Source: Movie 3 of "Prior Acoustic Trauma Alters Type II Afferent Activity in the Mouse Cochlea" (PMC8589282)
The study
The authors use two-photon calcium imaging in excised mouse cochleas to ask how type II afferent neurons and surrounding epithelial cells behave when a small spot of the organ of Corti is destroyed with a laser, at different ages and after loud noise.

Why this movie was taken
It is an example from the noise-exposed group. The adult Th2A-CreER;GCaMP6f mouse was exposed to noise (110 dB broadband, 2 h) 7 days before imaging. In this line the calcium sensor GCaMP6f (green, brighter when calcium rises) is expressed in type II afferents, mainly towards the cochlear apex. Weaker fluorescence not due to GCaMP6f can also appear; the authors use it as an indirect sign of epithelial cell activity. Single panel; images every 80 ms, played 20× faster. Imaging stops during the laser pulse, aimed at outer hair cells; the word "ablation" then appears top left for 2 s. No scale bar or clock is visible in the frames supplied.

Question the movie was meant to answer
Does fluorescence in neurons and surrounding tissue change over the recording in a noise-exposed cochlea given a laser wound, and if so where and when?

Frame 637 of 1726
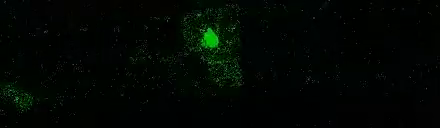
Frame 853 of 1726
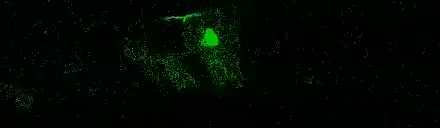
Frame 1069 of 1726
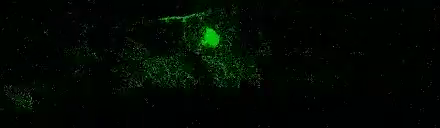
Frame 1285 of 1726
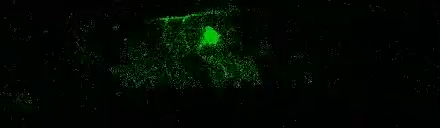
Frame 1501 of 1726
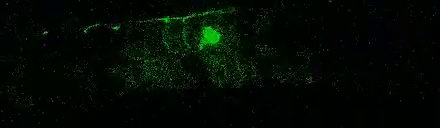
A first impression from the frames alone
The probable type II fibre lights in stages, starting near the wound, instead of all at once. Seen: at 853 only a short stretch with one spur is bright. The spur away from the remnant joins clearly later (about 938-1086). The opposite end past the remnant extends by about 1233-1282. By 1381 three beads well outside the lit epithelium are bright and stay so. Earlier notes place a faint line and beads in these same positions before the wound. Established: calcium entering through voltage-gated channels in a depolarised neurite should rise along much of it quickly. Inference: early rises look local, perhaps purinergic calcium entry near damaged cells, while the joint lighting of the beads at about 1340-1375 may mark a change to depolarisation reaching the whole neurite or to failing calcium clearance. The switch from local repeated rises to an extended sustained load could separate signalling from early neurite injury.

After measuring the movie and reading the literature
Injured-ear nerve fibre lights up in stages
In one recording from a noise-damaged mouse cochlea, a thin nerve fibre beside a laser wound first brightened in local bursts that left its two most distant visible beads dark, and some 40 seconds later the rest of the visible fibre, including those beads, brightened within about two seconds and stayed bright.

Not testable here: cause, and whether this happens in other fibres. There is one fibre in one recording, no drug or marker, and neither other movie is a matched control.

The staged lighting itself is real. A line and three outlying beads are faintly visible before the wound. After ablation a broad tissue flash passes; the two best isolated beads gain little contrast over it, so a fibre response then is unproven.

The fibre's delayed activity starts at frame 814, in a stretch about 7 um long roughly 10 um from the burn. In 11 windows from 814 to 1300 the near stretch was raised in 11 of 11. The two farthest beads stayed within noise in 11 of 11, the nearest in 8 of 11, with small rises late on. The responding length grew overall but fell back twice, so recruitment is partly graded.

Between about 1330 and 1354 the rest of the line rose and stayed up to the end. Leftward, half-rise ran from 1333 near the wound to 1354 at the farthest bead, in non-decreasing order over six segments; the two farthest overlap. Rightward, order was unresolved, and first detectable rises at two of the beads coincided. If a frame is 80 ms, as the match to Fig 9B suggests, the local phase lasted about 40 s and outward recruitment about 1.7 s.

The field moves half a pixel at most, an off-line punctum stays flat, tissue flanking the far beads stays flat while the dim line between beads rises, and nothing is clipped. Tissue under the nearest bead brightens slightly, far less than the bead.

The interpretation is partly supported: local then fibre-wide signal is seen. ATP entry, depolarisation, an internal calcium wave or failing clearance are all untested. Nearby epithelium does relight slightly before the first burst. The slow outward lag argues against simple electrical spread without excluding calcium build-up during spiking. Overlapping fibres and a sensor blind to small rises remain possible.

The paper reports delayed responses, and Fig 9B already plots the timing as traces without positions. Its Discussion does not treat spread along a fibre. Late rises also appear in one prehearing and one mature trace, so noise is not shown to be required. The nearest outside result is near-first then whole-axon calcium after axotomy, over hours. What is new is the spatial reading of an already plotted event.

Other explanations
1. Focus drift: shifts <=0.5 px and none at the step, control punctum flat. 2%.

2. Display threshold or bead thickness: beads are above background at baseline, yet change 0.0+/-0.1 of their late rise. 4%. Softer form, a co-operative sensor hiding small early rises in far beads: not testable here. 15%.

3. Epithelial NGAF mistaken for fibre: against for the late step at b45 and b85 (flat flanks); below b116 tissue rises slightly, far too little to explain 9.6 to 89.4. It does confound frames 103-300, where b45 and b116 gain little over haze. 3% for the late events.

4. Overlapping fibres, one local and one carrying the beads: dim on-line signal between beads and near-joint step favour one fibre, but not proof. 15%.

5. One growing source with passive decay, no change of mode: for, reach grows overall, and b116 gives small rises before the step, so recruitment is partly graded. Against, b45 and b85 go from no detectable change to about 6-8 times. 25%.

6. Internal calcium wave: for, distance order on one side; against, order unresolved on the other and coincident first rises. 25%.

7. Early neurite injury with failing clearance: for, no recovery by the end; against, early bursts recovered at some segments and no blebbing seen. 30%. Rivals 5-7 concern mechanism and are not exclusive.

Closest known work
PMC8589282 (source, opened): same recording, staged onset by ROI in Fig 9B. What is left: position of each onset, silence of far beads in early windows, and the lag along the fibre.

PMC10899329 (opened, keyword passages): same group's review; delayed repetitive type II and epithelial signals after noise, PPADS reduces spatial spread. No staging within one fibre found in those passages.

PMC8973397 (opened, keyword passages): cut sensory axons, calcium near the cut first, whole distal axon hours later. Same shape; differs in time scale and in being a transection.

PMC6484507 (opened, passages): epithelial waves synchronise immature outer hair cells; no fibre staging found.

PMC7614209, PMC4437044: search summaries only.

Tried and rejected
Drift, clipping, identical frames and tissue glow at the beads. Growth of the burn remnant as trigger: slow increase, no convincing jump. Steady monotonic growth of reach: rejected, it falls back twice. Fully silent beads before the step: holds for b45 and b85, not b116 (8 of 11). Distance order on both sides: held only on the left. My right-hand limit of 196 in a check was a cell-border dip; a check shows x 206-214 responding from about 898. Movie 2 as control: too different. Only every third frame was available, so lags under about 0.24 s are unresolved.

